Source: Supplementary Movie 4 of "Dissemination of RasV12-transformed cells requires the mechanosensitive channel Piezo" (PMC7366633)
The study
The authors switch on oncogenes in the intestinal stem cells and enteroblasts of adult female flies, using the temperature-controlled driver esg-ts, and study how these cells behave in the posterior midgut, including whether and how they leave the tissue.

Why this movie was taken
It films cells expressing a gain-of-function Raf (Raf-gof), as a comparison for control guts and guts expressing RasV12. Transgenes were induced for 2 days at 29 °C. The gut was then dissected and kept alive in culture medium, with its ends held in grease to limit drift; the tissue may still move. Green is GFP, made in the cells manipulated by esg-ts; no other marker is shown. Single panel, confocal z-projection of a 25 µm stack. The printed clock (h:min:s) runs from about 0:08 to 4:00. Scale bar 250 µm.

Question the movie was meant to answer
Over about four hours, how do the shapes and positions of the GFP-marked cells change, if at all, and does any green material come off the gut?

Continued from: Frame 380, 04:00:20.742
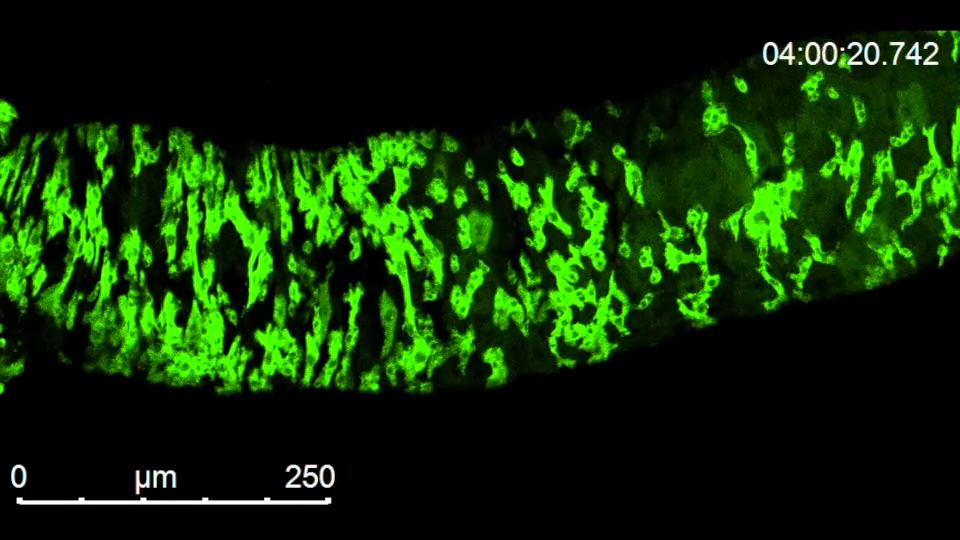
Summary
In the adult midgut, basal stem cells and enteroblasts replace epithelial cells. Raf-gof activates MEK–ERK signalling; Ras/Raf/MAPK signalling is known to promote progenitor growth and division (PMC4684324). After two days of induction, marked cells at 0:08 covered about 45% of the posterior half, roughly twice the 20-25% in the paper's control movie, but only about 22% of the anterior half.

Over four hours, the tissue moved more than its cells did relative to one another. The anterior gut first bent sideways, until about 0:42. From about 1:04 to 2:02 the outline swung back while the marked cells on its face did not follow fully, so the tube rolled. By the end, posterior and middle cells had moved about 40-50 µm across the tube, although its outline there finished within about 10 µm of where it began; anterior cells had moved about 85-95 µm against about 10 µm for the free edge. The middle and anterior gut also crept toward the posterior end until about 3:04, shortening the crowded half by about 5%. Visceral muscle tension or slack in the mount could explain this. Rolling turned hidden cells into view, so the large anterior cluster changed from a patch at the gut edge to a branched mass. Shifting creases in the unmarked epithelium also hid or exposed cells within minutes.

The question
The movie answers this partly. Raf-gof cells mostly keep their shapes and relative positions: compare the posterior groups and bridge cell at 0:08, 1:04, 2:02, 2:42 and 4:00. Their large displacements are shared with surrounding tissue, so I see no sustained crawling. Apparent spreading of anterior cells by 2:02 coincides with the roll, though a projection cannot exclude some real spreading.

I see no marked cell clearly leave. Small GFP-positive particles beside the gut do not accumulate, whereas the same count rises about fourfold in the RasV12 movie. The strand outside the posterior end was present at 0:08, moved with the gut and resolved into nucleated cells by about 1:04-2:02. It is probably another tube, perhaps a Malpighian tubule, whose renal stem cells also express esg (PMC7093152), and is not evidence of exit. Luminal loss, cells outside the stack and rare events remain untested, and one gut per condition cannot establish a difference.

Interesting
1. Posterior progenitors are far more crowded than anterior ones, with a fairly sharp transition; only the posterior half exceeds the control density. The regions may differ in starting progenitor number, driver strength or response to Raf. The pattern is clear in this gut; its cause is uncertain. Counting progenitors and staining phosphorylated ERK and mitotic cells across several guts, with GFP-only controls matched for region, would test this.

2. Many posterior cells stretch around the circumference throughout, but so do control progenitors, and normal midgut clones also tend to run around the tube rather than along it (PMC3755342). The alignment is therefore probably set by the tissue, perhaps by circular muscle, its matrix or packing between enterocytes, and Raf does not abolish it. I am confident of the alignment, not the mechanism. Labelling muscle, basement membrane and cell borders, then disturbing integrin adhesion, would distinguish these.

3. A stretched cell joins two anterior clusters for four hours, and a broad, dim cell persists beside small bright ones. The first may be a stable contact, the second a maturing enterocyte with inherited GFP; both readings are tentative. Membrane labelling and volumetric imaging could test the contact, while Delta, Su(H) reporter and Pdm1 markers, with lineage tracing, could test identity.

